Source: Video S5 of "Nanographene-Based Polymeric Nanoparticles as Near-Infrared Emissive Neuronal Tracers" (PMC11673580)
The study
The authors make polymer nanoparticles containing a red to near-infrared fluorescent nanographene dye (DBDNC-NPs) and test how they behave in HEK293T cells and in mouse sensory neurons.

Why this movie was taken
Mouse dorsal root ganglion neurons were cultured for 14 days in a PDMS microfluidic device whose two main chambers, one for cell bodies and one for axons and terminals, are joined by microchannels. Nanoparticles were added only to the axonal chamber, incubated for 6–24 h and washed out before live confocal imaging. The movie is described as a zoomed-in view. Red is DBDNC-NP fluorescence (561 nm excitation); the grey background is probably transmitted light, which the paper does not state. It is a single panel with no clock, scale value or side labels. Live-imaging frame time was about 1.2 s in general; the interval for this file is not given, and many frames are repeats. Tick marks on the border have no stated spacing.

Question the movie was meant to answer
Do the nanoparticle signals move in the neurons, and if so, in which direction and how fast?

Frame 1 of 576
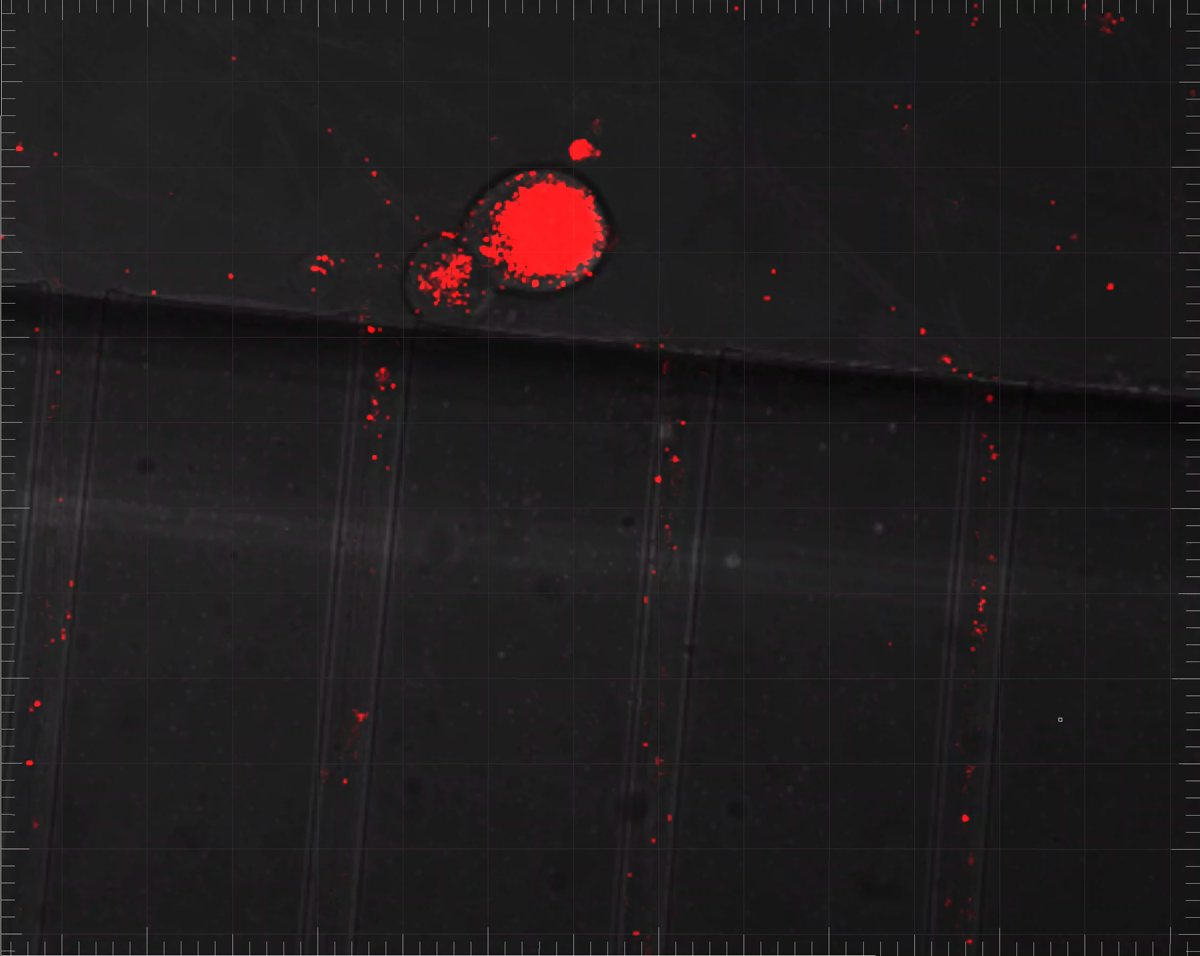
These are sensory neurons from the dorsal root ganglion, whose cell bodies sit in one chamber while their axons pass through narrow microchannels to another, where the nanoparticles were offered. In axons generally, material taken up at the far end is enclosed in endosomes, and dynein carries these along microtubules toward the cell body, where many mature into or fuse with lysosomes; kinesins drive traffic the other way. The movie asks whether nanoparticle-carrying compartments make this journey, in which direction and how fast.

At the start, the axons already hold nanoparticle cargo as separate puncta strung along all four visible channels, probably endosomes or lysosomes rather than single particles. Beyond the channel mouths, a large rounded cell, probably a neuronal soma, is packed with signal, merged by saturation at its centre but resolving into puncta near its edge. Its smaller neighbour, a second neuron or perhaps a glial cell, holds fewer, clustered puncta. A line of puncta near these cells probably marks a thin neurite.

Because dye was added only on the axonal side, this loading suggests that hours of retrograde delivery have already filled the soma, although leakage between chambers or uptake of released material could contribute. One frame cannot show direction or speed.

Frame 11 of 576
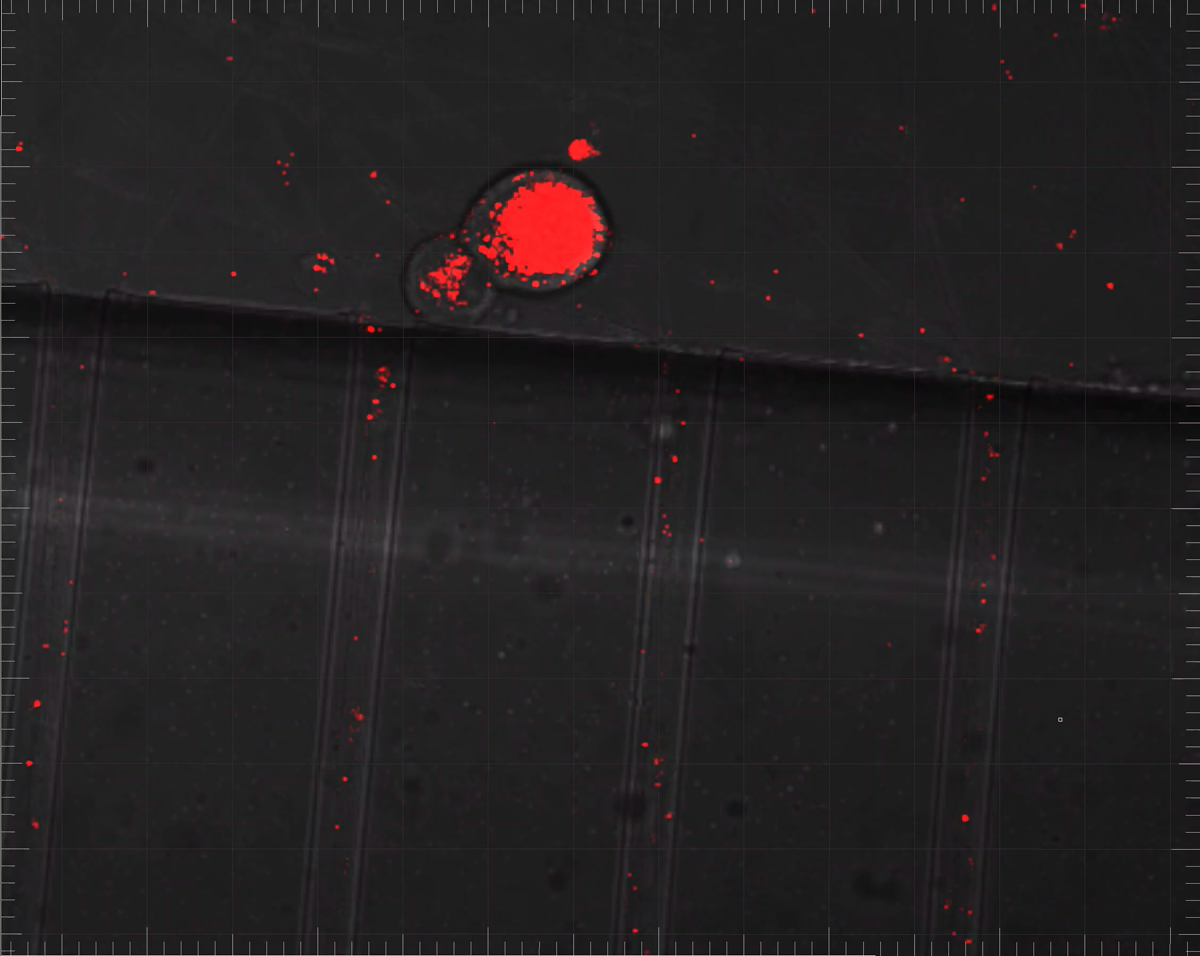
The axons now separate into two cargo populations, one parked and one mobile. Just inside the channel mouth nearest the somata, a cluster of puncta holds its place throughout, as do several bright puncta in the next channel, probably lysosomes that are tethered or between motor runs. In the neurite beside the smaller cell, two puncta stay put while their neighbours disappear.

One mobile compartment can be followed. Just outside the mouth of the farthest channel, a punctum leaves a row of parked ones and runs into the cell-body chamber through four successive positions, all in one direction, slowing at the end. It covers about three-fifths of the large soma's width. If this neurite leads from the channel back to a cell body, as is likely, the run is retrograde, as dynein would give.

Speed stays open without an exposure interval. The longest step, about a third of a soma width, would be 6–12 µm for a soma of 20–40 µm. Endosomes in similar cultures average about 1.9 µm per second [PMC4674899], so that step would take roughly 3–6 s, longer than the 1.2 s usual here. The large soma's packed store barely changes.

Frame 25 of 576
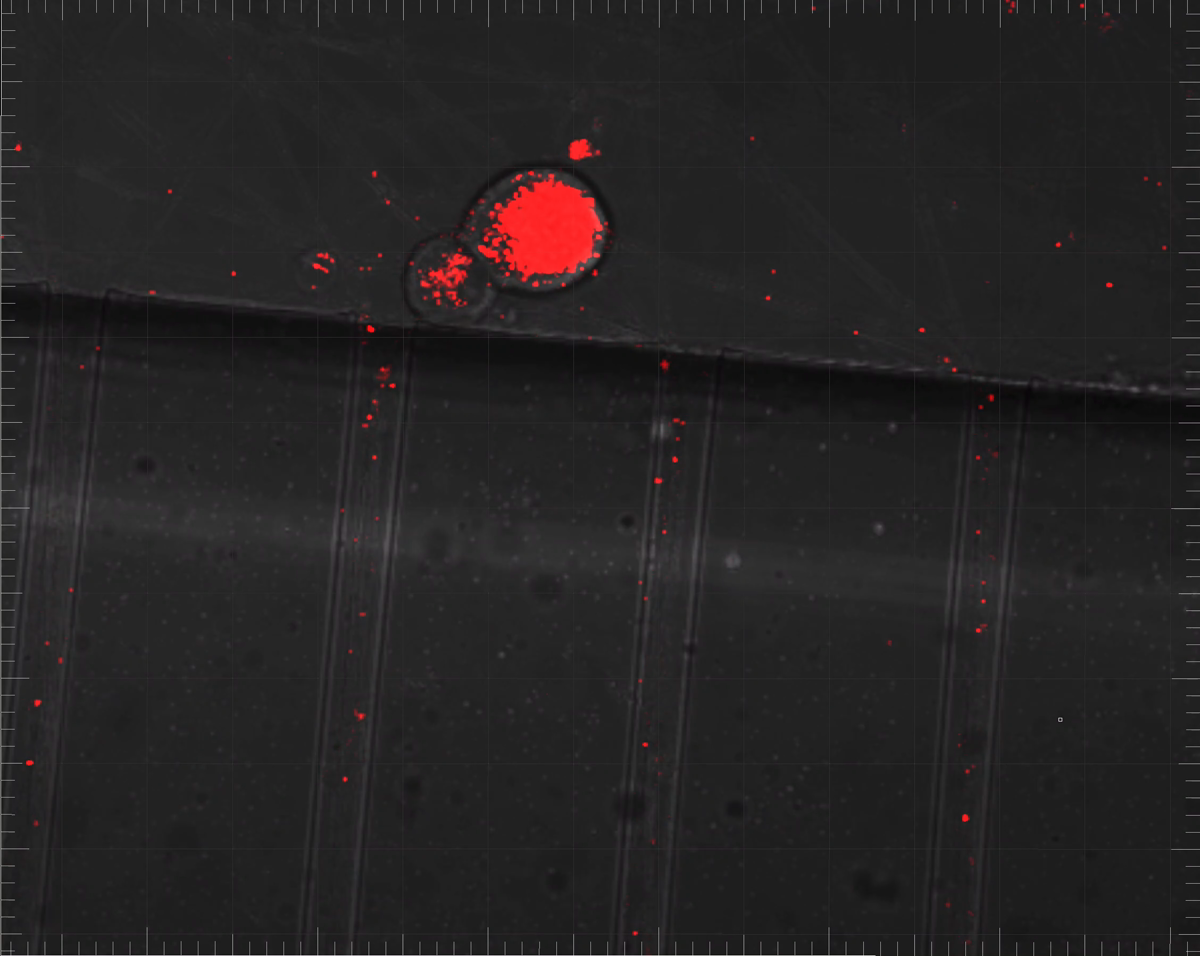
The axons keep shuttling some cargo while holding the rest, and the parked population now proves long-lived. The cluster just inside the channel nearest the somata keeps its arrangement, and the brightest punctum in the next channel does not move. These compartments are probably lysosomes or late endosomes that are tethered or lack engaged motors.

The run beyond the farthest channel now ends: its punctum halts in the chamber and stays. A second punctum then appears behind it on the same faint process, follows in the same direction for about a quarter of the large soma's width, slows and stops just short of the first. Two compartments travelling away from a channel mouth and halting together fit retrograde, dynein-driven cargo meeting a local stopping site, although the soma this neurite belongs to is not shown.

In the neurite beside the smaller cell, a third punctum appears between the parked pair and the cell, then stays, as if a mover had paused. Deeper in the channel nearest the somata, faint puncta appear at scattered sites without stepping steadily toward the mouth, so they show no direction. The large soma's store is essentially unchanged, so any delivery is small beside what it already holds.

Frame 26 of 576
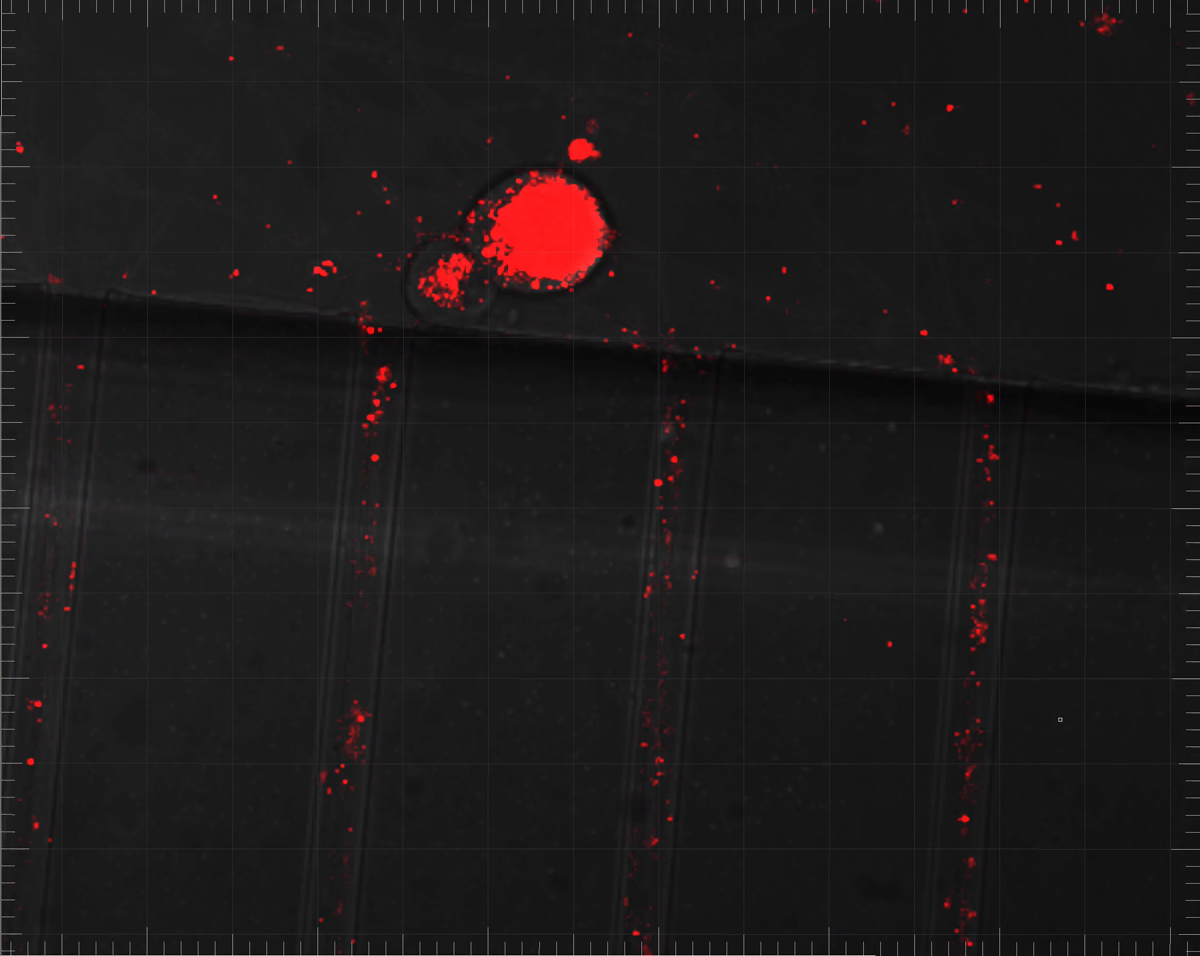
The neurons almost certainly did not take on new cargo here. Puncta multiply at once in all four channels, in both cells and across the cell-body chamber, while the parked compartments in the channel nearest the somata and the next one keep their places. Motor-driven delivery would bring organelles in along the axons one after another, not everywhere together. The transmitted-light detail also softens and dims in the same step, so a change of focal plane, detection settings or frame averaging, or a break in the recording, is the likelier cause.

The view still tells us something about the axons: each channel probably carries a bundle with many more cargo compartments, several of them faint, than the earlier sparse puncta implied. The large soma's fuller store and the smaller cell's denser cluster should likewise not be read as fresh retrograde delivery. Some earlier "vanishing" puncta may therefore have dropped out of focus or below detection rather than travelled, and this step cannot be used to judge direction or speed.

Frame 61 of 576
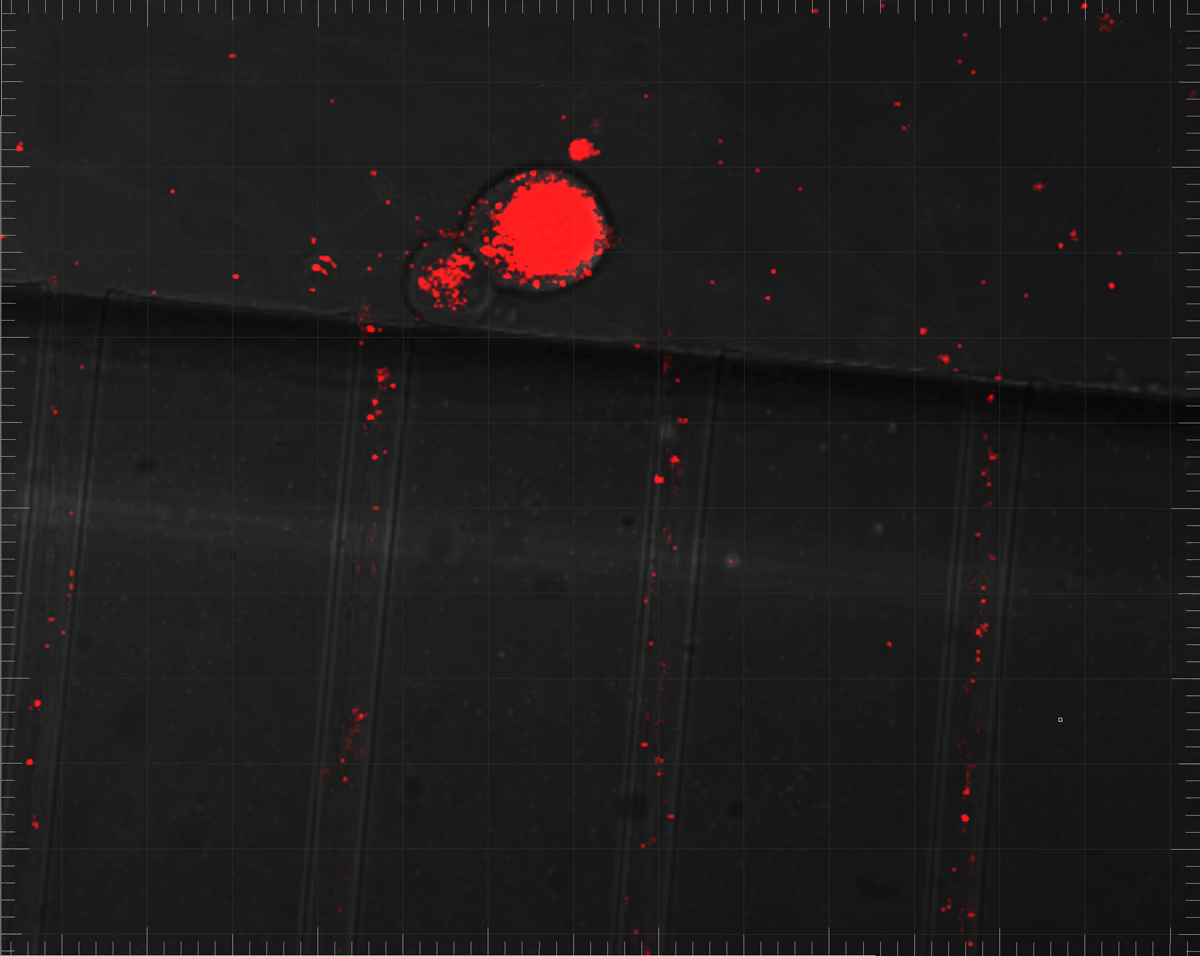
The neurons hold most of their bright cargo in place while faint signal fades almost everywhere, yet several compartments now move along traceable paths. In the chamber far from both somata, one bright compartment runs about a soma width along a thin straight process, then repeatedly reverses, often drawn out along its path. Such switching suits an organelle carrying both dynein and kinesin.

Slower runs go both ways. Along one wall of the next channel, a punctum steps toward the mouth by about a quarter of a soma width and stops, the retrograde direction. In the opposite outermost channel, a string of puncta first shifts slightly mouthward at its near end, then reverses, while its deep end moves axonward by about a fifth of a soma width. Their shared drift could be slow anterograde cargo or the axon itself sliding. Near the mouth of the next channel, a punctum approaches the large soma's underside, covering a third of its width, and halts outside it.

The fade is different: it strikes soma and axons alike, so transport between them cannot easily explain it. Bleaching or slow focus drift is likelier. The survivors, including the cluster nearest the somata and the next channel's bright pair, probably hold more dye.

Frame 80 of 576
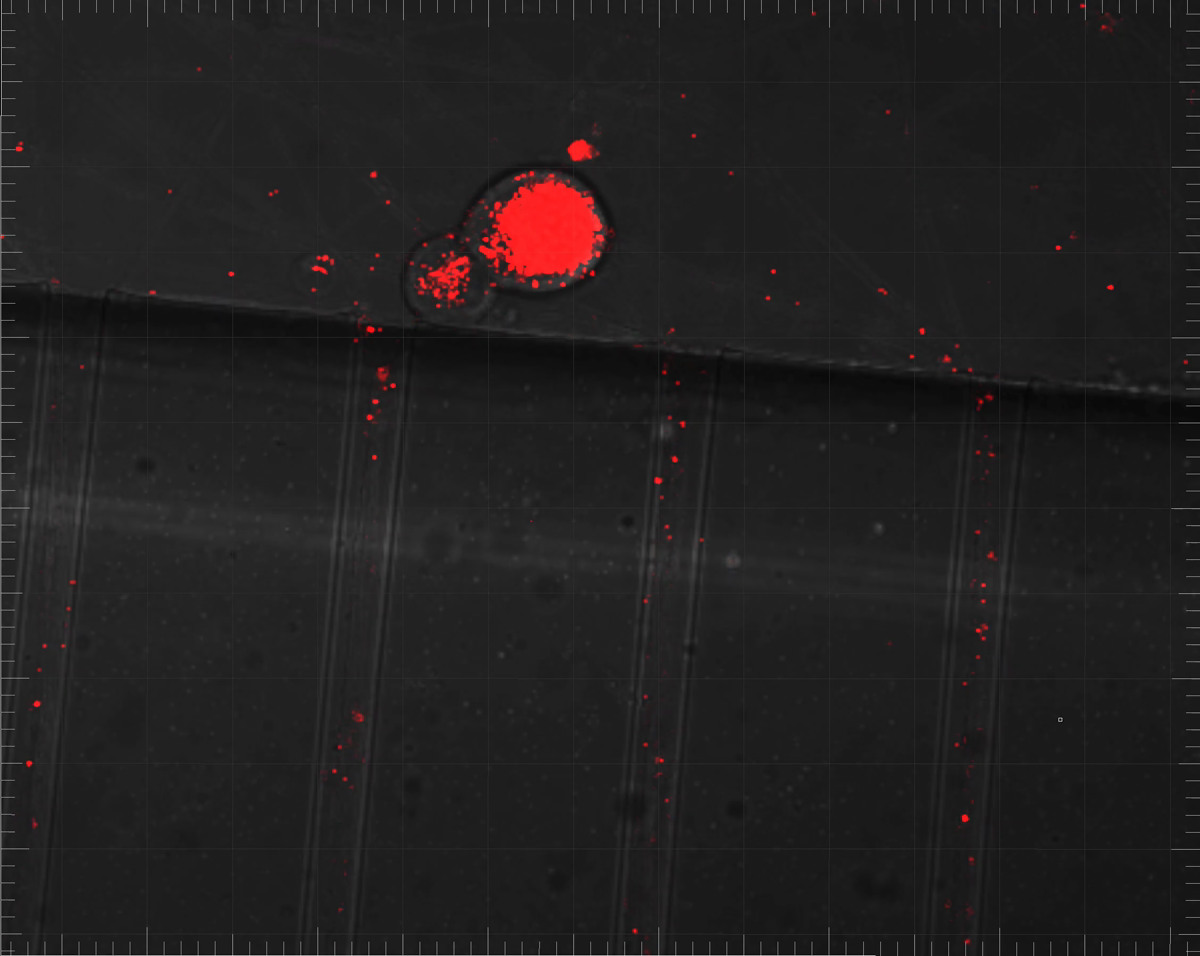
The axons keep their parked compartments while dim cargo thins further, so most of what remains in view is organelles that rarely move. In the channel nearest the somata, the cluster inside the mouth barely shifts, and the bright pair in the next channel also holds. The punctum that had stepped toward that channel's mouth now stays at its new site, so a mover has become a parked compartment. The large soma's saturated store retreats slightly at its rim.

Transport has not stopped. The string of puncta in the opposite outermost channel keeps moving axonward together, by about a tenth of a soma width, as slow anterograde cargo or a sliding axon would. On a neurite entering the gap between the two cells, the signal is briefly drawn into a streak, as if an endosome ran during the exposure. Late on, a punctum leaves the row at the farthest channel's mouth and heads into the chamber, the probable retrograde direction.

Between the large soma and the next channel's mouth, puncta also appear briefly along the wall, too scattered to be linked into runs. Without the exposure interval, none of these movements gives a speed.

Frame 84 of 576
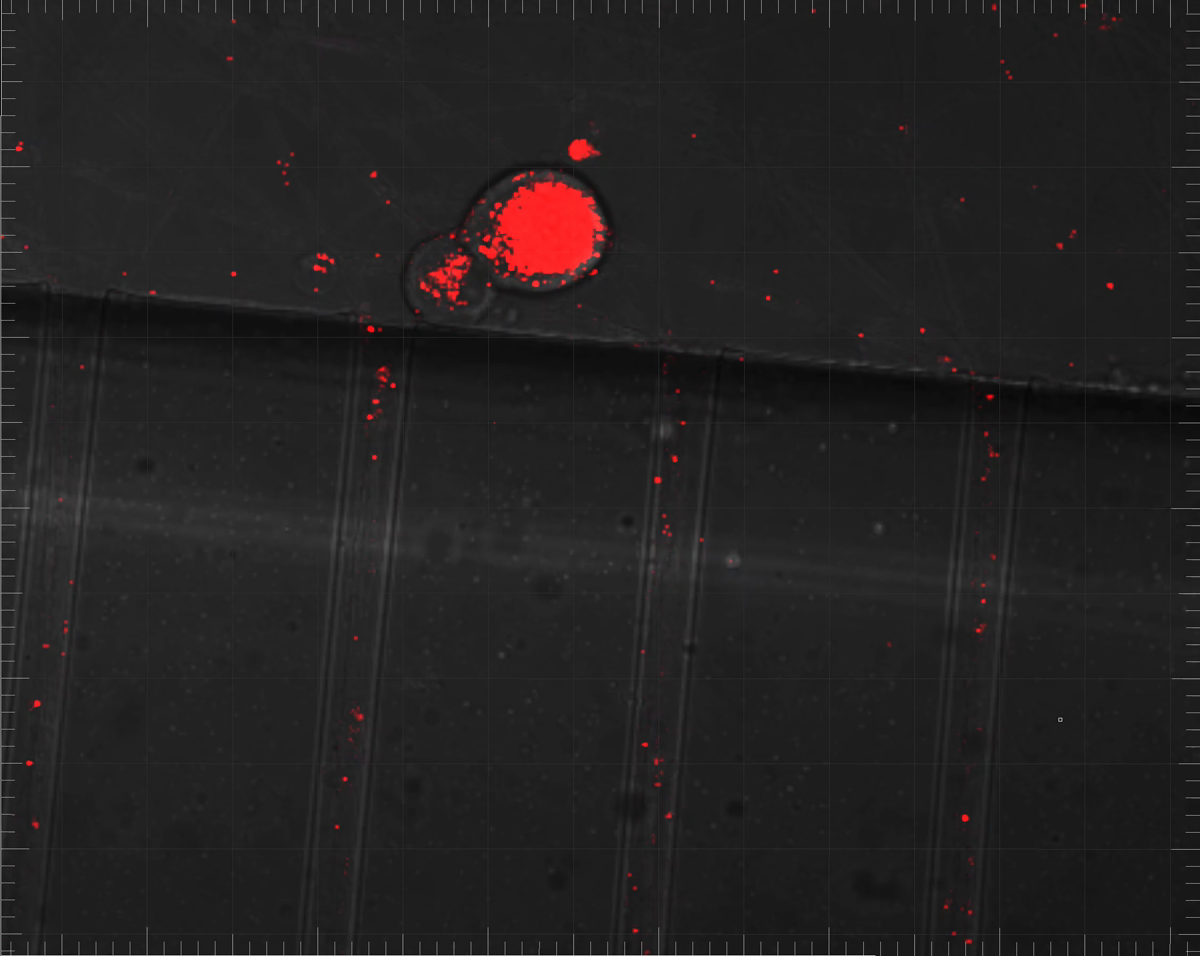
The axons now show parked cargo in all four channels, so long pauses look like a general property of these nanoparticle compartments. The cluster inside the mouth nearest the somata and the brightest puncta in the next channel stay put; so does a short chain with a bright punctum deeper in the channel farthest along the wall, and a few puncta in the opposite outermost channel.

Beyond the farthest channel's mouth, a punctum runs on into the chamber, away from the mouth, covering about two-fifths of the large soma's width before slowing. This is probably retrograde transport. The run matches the one seen at frames 8–11 position for position, so either organelles reuse this path very exactly or the recording repeats.

In the channel beside the somata's own, faint puncta briefly fill gaps, then mostly go, leaving a tight trio, without a traceable run. Out in the chamber, a short row of puncta regroups into an upright cluster. That could be a loose aggregate turning in the medium rather than axonal transport. The smaller cell's puncta shift locally, while the large soma's store barely changes.

